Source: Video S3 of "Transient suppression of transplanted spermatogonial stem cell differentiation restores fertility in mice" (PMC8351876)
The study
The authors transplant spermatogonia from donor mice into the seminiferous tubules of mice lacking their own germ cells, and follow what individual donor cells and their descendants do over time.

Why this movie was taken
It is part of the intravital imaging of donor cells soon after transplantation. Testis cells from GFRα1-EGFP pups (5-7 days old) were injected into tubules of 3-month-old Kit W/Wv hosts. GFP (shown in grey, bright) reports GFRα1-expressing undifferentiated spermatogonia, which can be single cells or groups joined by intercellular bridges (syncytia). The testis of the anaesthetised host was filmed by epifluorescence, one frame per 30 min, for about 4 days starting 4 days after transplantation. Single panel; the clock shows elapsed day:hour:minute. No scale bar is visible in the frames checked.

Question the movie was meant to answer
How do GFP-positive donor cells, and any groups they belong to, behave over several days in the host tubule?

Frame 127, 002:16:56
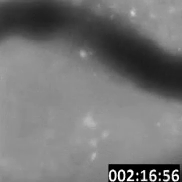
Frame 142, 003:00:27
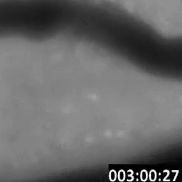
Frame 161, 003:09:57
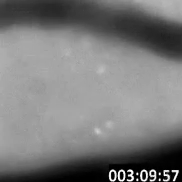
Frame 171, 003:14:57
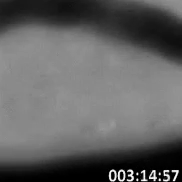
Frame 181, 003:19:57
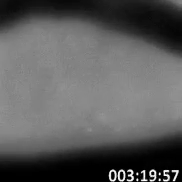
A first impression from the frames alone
One donor unit splits into a pair that travels together and a single cell that crawls away. Seen: from 002:17:56 the compact body resolves into two. Two smaller bodies move along the tubule as a closely spaced pair, then turn back, while one single cell advances toward the upper wall until 003:09:57. Their courses diverge for about 14 hours, unlike earlier gaps, which closed again. Established: GFRα1-positive syncytia can fragment in intact testes. Inference: bridges between the single cell and the pair have probably broken, while one may survive within the pair. Soon after transplantation, this could allow one settled syncytium to seed more than one potential colony. Bridges are not resolved, so separation of merely adherent cells is an alternative.

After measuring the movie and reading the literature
Transplanted stem cell group scatters; already reported
In one filmed group of transplanted sperm-forming stem cells, one cell crawls more than 60 micrometres away from two that stay close together, but the pair did not come from the same clump as the single cell, and the paper already shows this group breaking up.

Bridge breakage, the central inference, cannot be tested in this movie: bridges are unresolved. What follows rests on positions in one donor group.

Germ cells put into an empty testis must settle on the tubule wall and spread. Dividing spermatogonia stay joined by bridges, and breaking these makes independent units. The first reader saw one unit give a travelling pair and a departing single cell.

The departure is real. Tracking finds one cell, S, moving from 29 to 64 um from the lower spot D between frames 132 and 161, and from 76 to 33 um from a spot at the upper wall, while those references stay 94-104 um apart. From frame 138 to 158 it is over 30 um from both pair members and D in every measured frame. Two other bodies stay 10-20 um apart in 40 of 40 frames, moving out and back. Distances use a match to Fig 3C, good to perhaps 10%.

The family relationship is wrong. The compact body at frames 120-130 resolves into S and another body, L. The pair is already present below as separate bodies from frame 118. S is only 28-39 um from L before L fades, so lasting separation from L is not shown. The pair is not exclusive either: its inner member is under 30 um from D in 41 of 41 frames, and joint stepping is clear in one direction only. D may not belong to the group: a spot is seen there outside the compact group and is tracked from frame 82. An earlier cell, at frames 102-107, also left without a visible return.

The best explanation is late dispersal after fragmentation of a syncytium. By eye an X-shaped group becomes separate bodies around frames 88-95, but automatic counts vary from 5 to 9 and do not prove eight cells. Seeding of several colonies is untested. The clonal split suggested in Video S2 did not pass a gap measurement, so I claim no repeat.

The paper already reports the event. Video S3 is titled as fragmentation; Fig 3C uses this group as its example, marks bodies individually and labels the outcome 8 single cells. A three-cell chain giving a single and a pair is tabulated in Fig 3E, and Fig 4A models fragments migrating. Hara et al. describe fragmentation in intact testes.

One small tension remains. Methods call a bridge intact if cells stay within 30 um for over 6 h. The pair does so for about 20 h, yet is labelled as singles. The same closeness between the pair and the doubtful spot D shows how little proximity proves. The finding is ordinary and already in the source.

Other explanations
1. Never-bridged adherent cells that part: for, bodies touch and separate repeatedly (f100-119) and clonality is not marked; against, the connected X shape at f82-84. About 0.12.
2. A long thin bridge persists: for, low resolution; against, up to 67 um apart on diverging courses. About 0.08.
3. Drift, warping or focus: rejected for S (D-A stable at 94-104 um while S-A more than halves). Not rejected for the fading of L or of the f102-107 cell.
4. D is not a product of this group: a spot is seen there outside the compact group by eye at f50-66 and tracked from f82. Likely, about 0.6; the automatic track before f82 failed, so continuity is not proven.

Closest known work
PMC8351876 (opened): same movie, clone and event; it scores all products as single cells.
PMC4010676, Hara et al. 2014 (opened): nearest independent paper; live imaging in intact testes shows GFRa1+ syncytia fragmenting at rates comparable to division, with odd-sized chains. Differs in being homeostasis, not transplant.
PMC3744460 (JMJD3 and cyst fragmentation; only the abstract opening in a check, not opened).
Left as new: only the closeness of two products for about 20 h in one clone, which is a scoring detail, not a finding.

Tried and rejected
Drift as cause of S's move (rejected). Common parent of pair and single (rejected by back-tracking to f118). P1-P2 as uniquely coupled (not supported: P1-D as close; step correlation only in x). Peak counts as proof of eight separate cells (failed: 5-9 per frame and 5-7 while still connected). Video S2 split by longest gap (inconclusive because of missed peaks). Tracking D before f82 (failed, links jumped to noise). Late signal loss as death (not tested; focus and contrast change).

